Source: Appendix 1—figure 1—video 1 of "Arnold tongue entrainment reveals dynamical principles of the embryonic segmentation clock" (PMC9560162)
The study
The authors culture posterior presomitic mesoderm from E10.5 mouse embryos as flat explants (2D-assays) in a microfluidic chip, give periodic drug pulses, and measure the clock's response, mostly treating each explant as one oscillator.

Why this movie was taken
It looks at space within the explant. Tissue expresses LuVeLu, a Venus reporter of Notch signalling driven from the Lfng promoter. Raw fluorescence is not shown: each pixel's detrended timeseries was wavelet-analysed, and colour gives local period, 100 min (dark purple) to 250 min (yellow); the area outside the tissue is also dark. CTRL received DMSO pulses, DAPT (acts on Notch signalling) 2 µM pulses, every 170 min, 30 min each. An opening slide with a text headline shows stills at 640–940 min (CTRL top, DAPT bottom). The last frame shows two CTRL and two DAPT samples: period maps above, surface plots (height = period) below. Intermediate layout not checked. Dorsal up; the centre corresponds to posterior mesoderm. Imaged every 10 min; minutes count from experiment start. Scale bar 100 µm.

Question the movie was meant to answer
How is oscillation period distributed across the tissue over time, with and without DAPT pulses?

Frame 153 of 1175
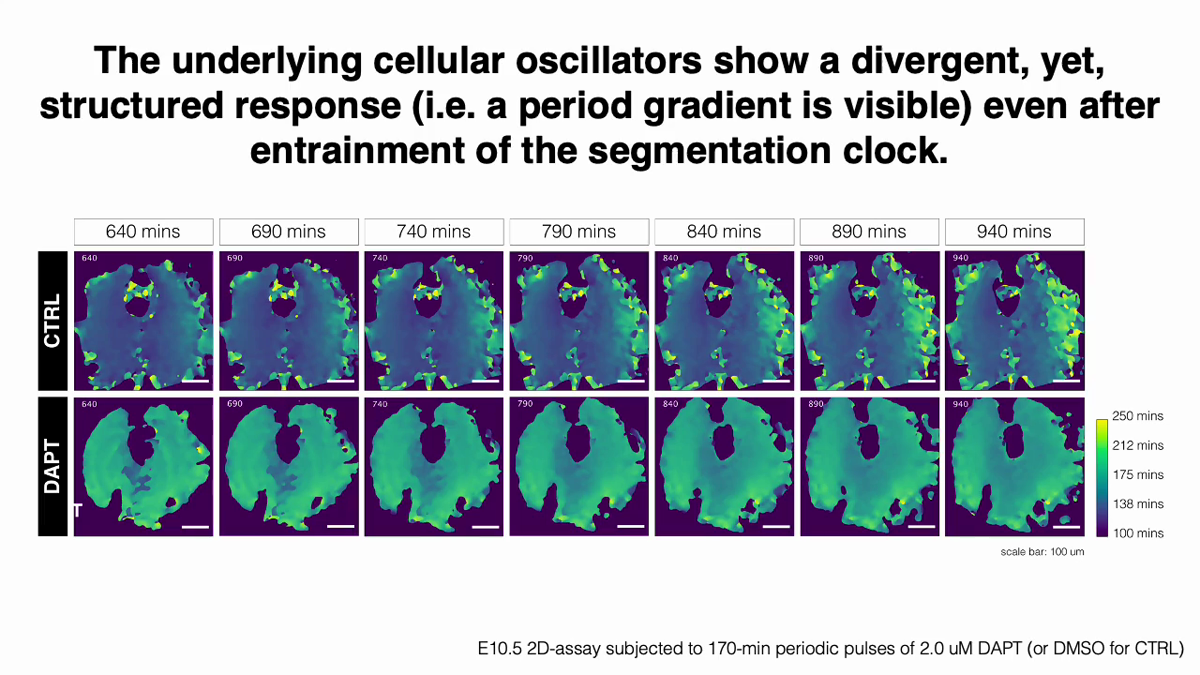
Each presomitic mesoderm cell carries a segmentation clock: delayed negative feedback by Hes/Her-type repressors drives cycles of Notch target expression, including Lfng, which LuVeLu reports. Notch signalling between neighbours helps keep the cells in step. In other work on such flat explants, central cells keep a stable period while peripheral cells progressively slow and stop oscillating as they differentiate [PMC4752819], so the centre stands for posterior mesoderm and the periphery for more anterior tissue. DAPT inhibits γ-secretase and so blocks Notch receptor cleavage; pulsing it every 170 min tests whether an imposed rhythm sets one period everywhere or leaves the gradient in place.

The stills, from 640 to 940 min, show the control clock running freely, with most interior cells cycling at roughly 125–145 min and slower cells at the margin. By 890–940 min slow cells spread inward along one flank, probably as that tissue matures, though the patchiest extremes may reflect weak rhythms the wavelet fits poorly. The DAPT-pulsed tissue cycles more slowly throughout, but not at one period: outside the centre most cells read about 175–195 min, and a central patch near 140–150 min at 640 min slows to about 155 min by 740 and about 160–170 min by 940. The pulses therefore appear to shift the gradient upward. Its centre-to-rim difference stays obvious and narrows only as the centre slows.

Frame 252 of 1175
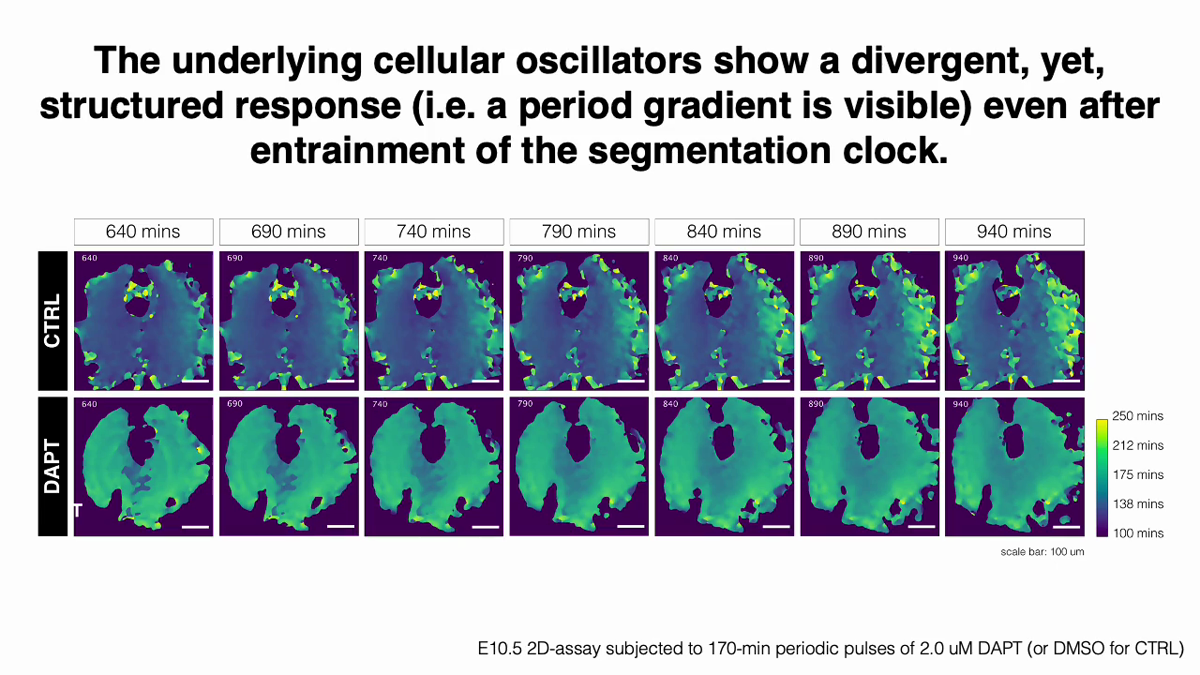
The explants did not advance over this interval: the same stills from 640 to 940 min are on show, so there is no new evidence on how the clock's period changes, and the earlier reading stands.

One point in these maps is still worth drawing out. If every cell were strictly locked to the DAPT pulses, all would cycle at 170 min and differ only in phase. The pulsed tissue departs from that on both sides, with a faster centre and outer cells that read somewhat slower than the drive. That suggests locking is incomplete, or that cells keep drifting in phase as they mature, probably because the position-dependent slowing still acts beneath the imposed rhythm. Each wavelet estimate draws on neighbouring cycles, so the slowing of the centre between 640 and 740 min may have been sharper than it looks. With one explant per condition here, sample-to-sample variation cannot be judged.

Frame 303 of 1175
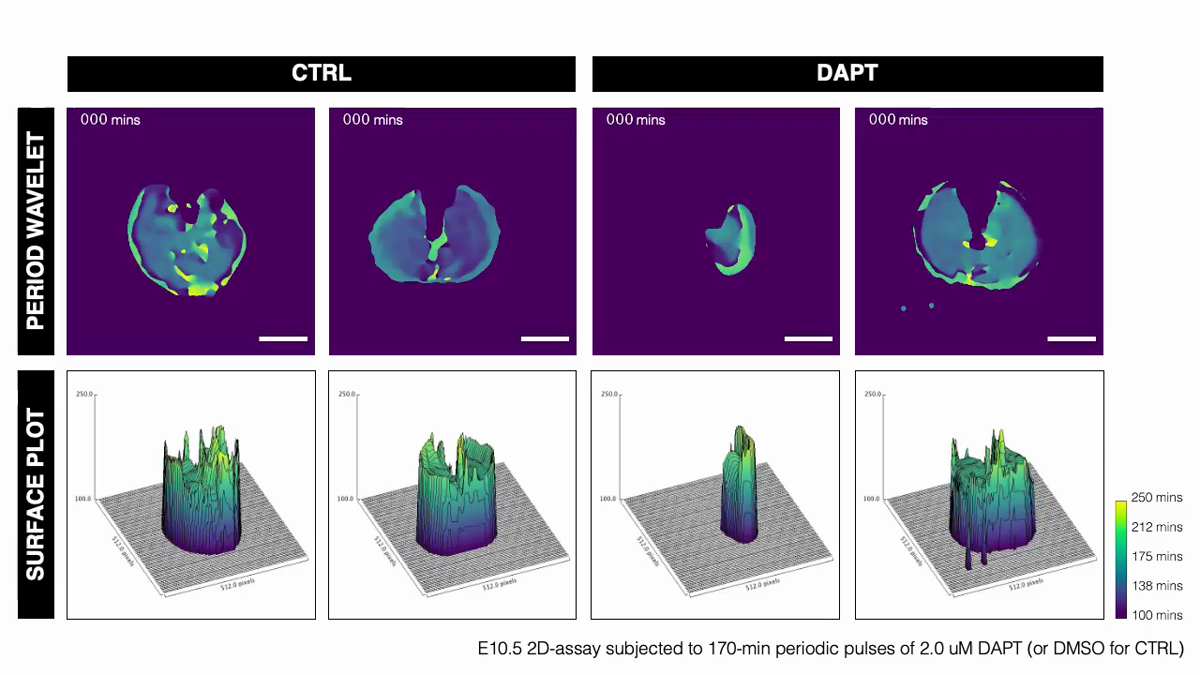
The explants are now at the start of the experiment, before repeated pulses could have set a rhythm. Clock cells in both controls and in the fuller DAPT explant cycle well below 170 min, mostly about 120–160 min in the interior, so the slower rhythm of the later DAPT stills probably developed during pulsing. A simple gradient is visible only in the second control, whose two lobes cycle faster inside, at about 120–140 min, and grade into an outer band of roughly 150–160 min. Elsewhere slow patches sit near the midline as well as in thin rims. Wavelet estimates at the very start of a recording rest on later cycles only, so these patches and sharp rims need not be real period differences.

The fuller explants are compact, about 250–280 µm across, against roughly 500 µm in the 640-min stills, so the tissue probably spreads as it grows in culture. The other DAPT explant gives a map only in a small crescent, perhaps because LuVeLu elsewhere is too dim to analyse. Two explants per condition now allow a limited comparison.

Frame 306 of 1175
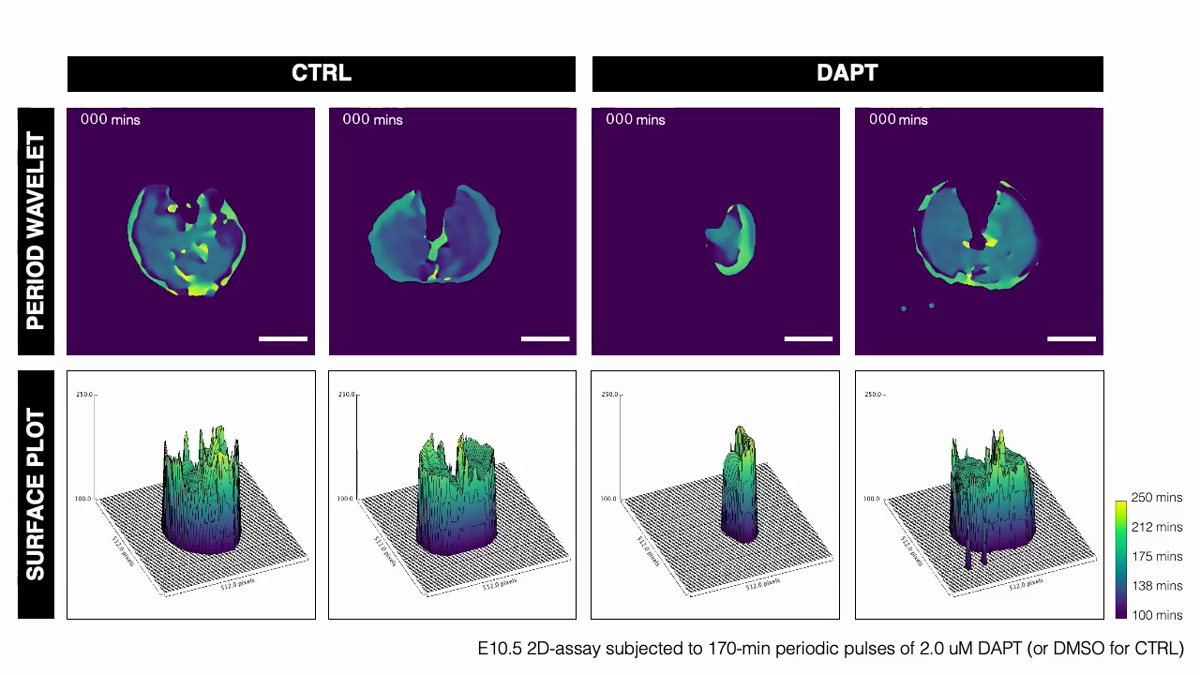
The clock did not advance over this interval: all four explants are still at 0 min with unchanged period maps, so nothing new is shown about how cells respond to the pulses.

The gradient in the second control deserves a little more weight. The slower outer band is broader than a thin edge and follows the outside of both lobes, which fits the expected slowing of more anterior, more mature cells and suggests that the tissue brought some of its gradient from the embryo. The slow midline strip between the lobes does not fit that pattern and may hold few strongly cycling cells. The other control is too patchy to confirm the gradient, and estimates at the start of a recording are the least secure.

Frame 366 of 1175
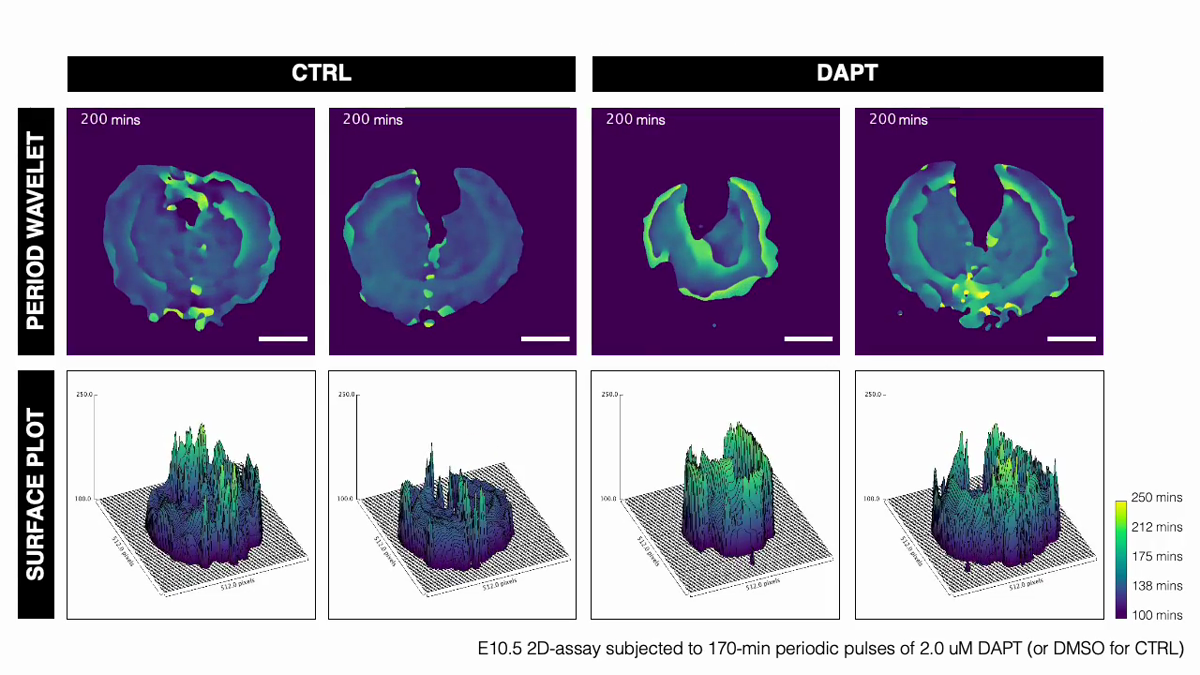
The clock now shows a clearer spatial pattern. In three of the four explants, cells inside cycle fastest, and a slower arc has formed around them. The interior is about 125–140 min in the controls and nearer 140–150 min in the fuller DAPT explant. The arc peaks at about 180–195 min in the fuller DAPT explant and is just as slow on one flank of the first control, weaker on that control's other flank and faint in the second control. It is already present by 40–80 min, and the companion explants received their first pulse only at about 140 min, so DAPT is probably not needed to make it. Slowing of more anterior cells may contribute. However, the arc stays at a fixed distance from the centre while the tissue edge moves out past it, and much of the band beyond it is faster, so it is not a simple gradient.

The fuller explants have spread to about 370–390 µm. Cells crossing fixed pixels could distort periods near the edge. The small DAPT crescent gained a separate patch that merged into a horseshoe, supporting LuVeLu becoming measurable in existing tissue as well as spreading. Its margin has slowed beyond 200 min.

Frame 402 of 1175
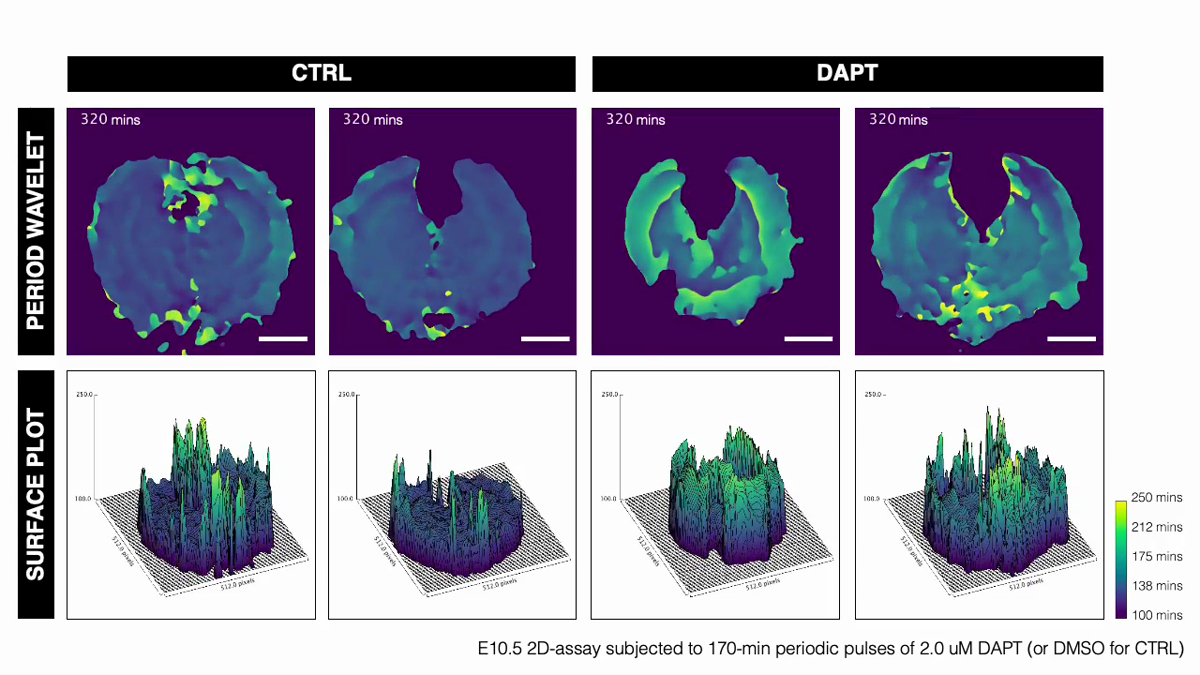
The control and DAPT-pulsed clocks are beginning to separate. Control cells are becoming more alike: their interiors stay near 130–140 min while the slow arc fades, to about 155–160 min on one flank of the first control and almost nothing in the second. A maturation gradient should persist or deepen, so the fading arc may be partly a settling-in response to culture or an insecure early wavelet estimate.

The pulsed explants keep more of the difference. Their interiors run at about 140–155 min. Outer cells are mostly at 155–175 min in the fuller explant and about 175–190 min in the smaller one, at or beyond the pulse period. The margin may therefore be responding first, its naturally slower cells needing less adjustment. If the pulses followed the companion explants' schedule, though, only one has been completed, and this pair already differed earlier.

In the smaller DAPT explant, measurable tissue has extended beyond the former slow rim, leaving it as an internal ridge that eases toward 200 min. All four explants keep spreading.

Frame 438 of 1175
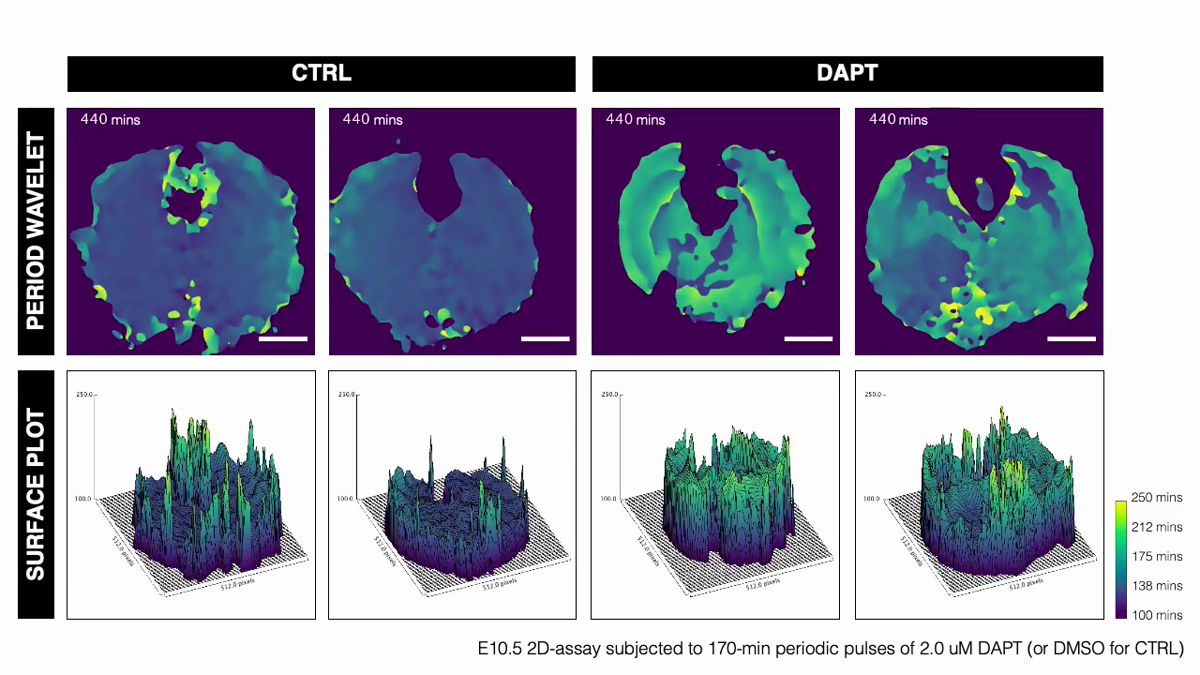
The pulsed clocks are slowing while the controls hold their own pace, which suggests entrainment is taking hold. In the fuller DAPT explant, cells across one lobe now cycle at about 160–175 min, close to the 170-min drive. The other lobe keeps a patch near 135–140 min that becomes more distinct as its surroundings slow, so the response is uneven and distance from the centre alone does not explain it. Each DAPT pulse briefly lowers Notch signalling and probably shifts a cell's phase by an amount that depends on when in its cycle it arrives; cells with shorter natural periods or different phases may need more pulses to lock.

In the smaller DAPT explant, most tissue outside the centre is already at about 175–195 min, slower than the drive, and the old ridge is shallower. Fast central patches near 125–140 min have abrupt edges, perhaps where natural and imposed rhythms compete and the wavelet picks one.

Control interiors stay near 130–140 min. The first retains a slower outer band of about 150–160 min, so some edge slowing occurs without DAPT.

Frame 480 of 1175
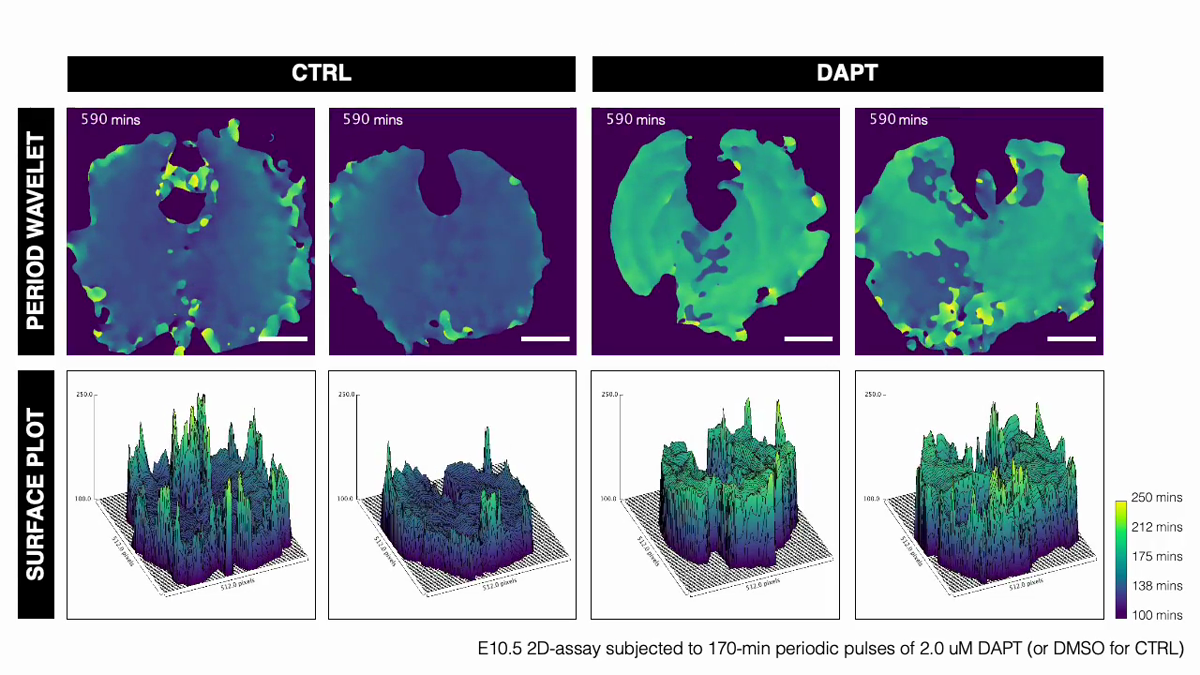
Most pulsed cells now cycle much more slowly than the controls, at about 175–195 min against 130–145 min, so the period shift depends on DAPT and not on culture alone. These readings sit at or somewhat above the imposed 170 min; in a companion pulsed explant, LuVeLu itself peaks every 170–180 min centrally and about 180–195 min laterally, so outer cells may not be strictly locked. In the fuller DAPT explant, tissue that ran at intermediate periods has slowed across both lobes. The lagging patch in one lobe stays near 130–135 min, at the control pace, and its boundary has sharpened from gradual to abrupt; similar pockets persist beside the notch.

This split, with few intermediate periods, fits cells either following the pulses or keeping their own rhythm. However, neighbouring cells may carry both rhythms, with the wavelet choosing the stronger one, so the sharp border need not separate two cell populations.

In the smaller DAPT explant, the fast central tissue breaks into scattered islands and the old ridge nearly levels with its surroundings. The slowed state is spreading, with posterior-like cells here among the last to follow.

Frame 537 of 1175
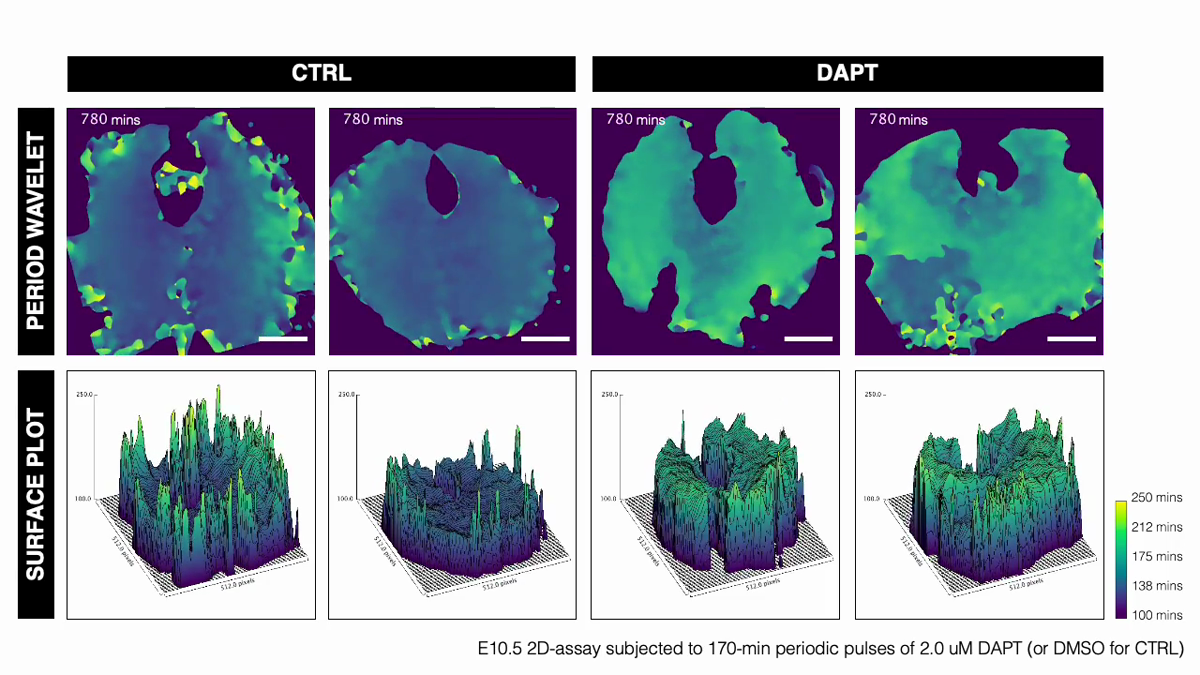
The pulsed tissue is settling into a continuous period gradient. In the smaller DAPT explant, the fast central islands lose contrast from about 650 min and blend by 740–780 min into a smooth posterior-like region at roughly 155–165 min, grading into 175–195 min outside, so the centre runs just faster than the 170-min drive and the periphery just slower. In the fuller explant, pockets beside the notch soften similarly, while the lagging patch keeps most of its extent and part of its sharp border but slows to about 150–160 min.

Intermediate periods replacing the islands support the earlier caution that abrupt borders need not separate two cell populations. Central cells are probably still drifting relative to the pulses, as faster natural rhythms pull against them.

Control interiors hardly change, at about 125–145 min, but one flank of the first control slows steadily to about 170–190 min, in a band some 80 µm wide, and a few slow patches appear on one flank of the second. Slowing at the margin therefore comes with culture or maturation; the shift of the interior still requires DAPT.

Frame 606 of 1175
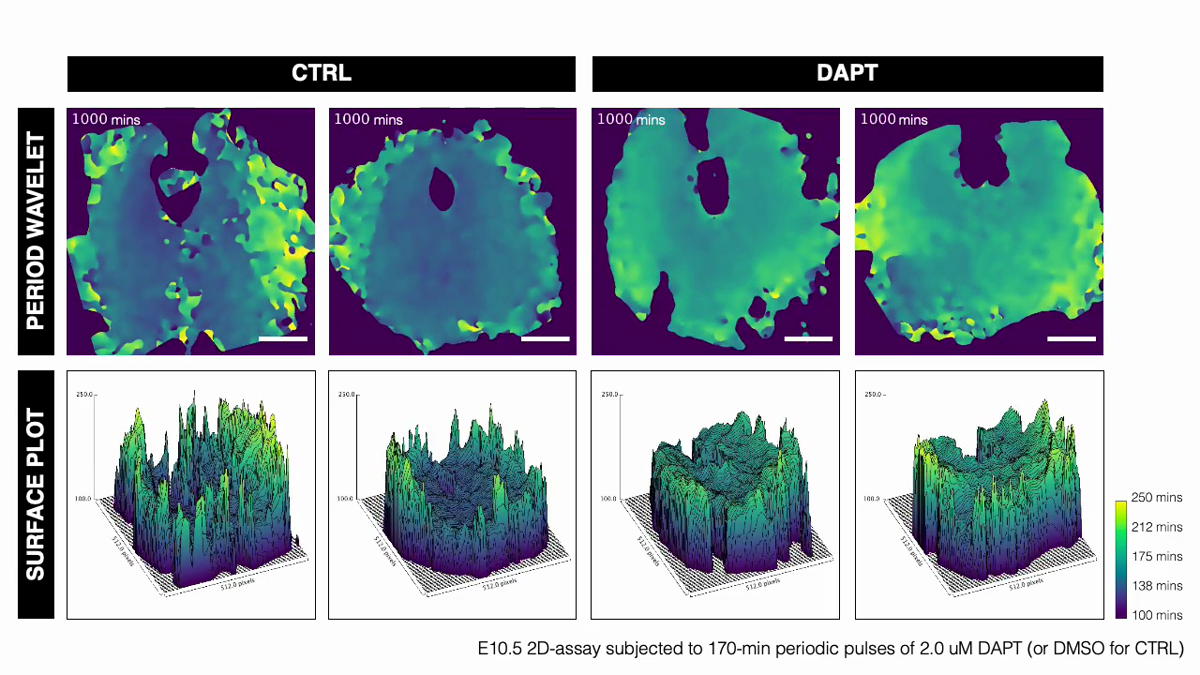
Outer cells in the controls are now slowing from the margin inward, probably because more anterior-like tissue is maturing and its clock is winding down. The first control's slow flank deepens to about 200–225 min and its other flank follows, while the second control's slow patches on one flank widen from about 25 to 90 µm and join a rim of about 155–190 min around an interior near 140–145 min. Sharp jumps between neighbouring patches suggest weakening or ending oscillations that the wavelet fits poorly, so the longest periods are less certain than the inward spread.

DAPT pulses do not prevent this gradient. The centre of the smaller explant slows from about 155–165 to 160–170 min, and most of the fuller explant's interior stays at about 180–195 min. The former lagging patch loses its border gradually over the whole interval, still about 30 min faster than its neighbours at 850 min and about 15 min faster by 1000. The fuller explant's flanks reach roughly 200–220 min, well beyond the 170-min drive, while the other explant slows less at its edge. Entrainment therefore appears to hold best near the centre, with maturing cells escaping the imposed rhythm on the slow side.

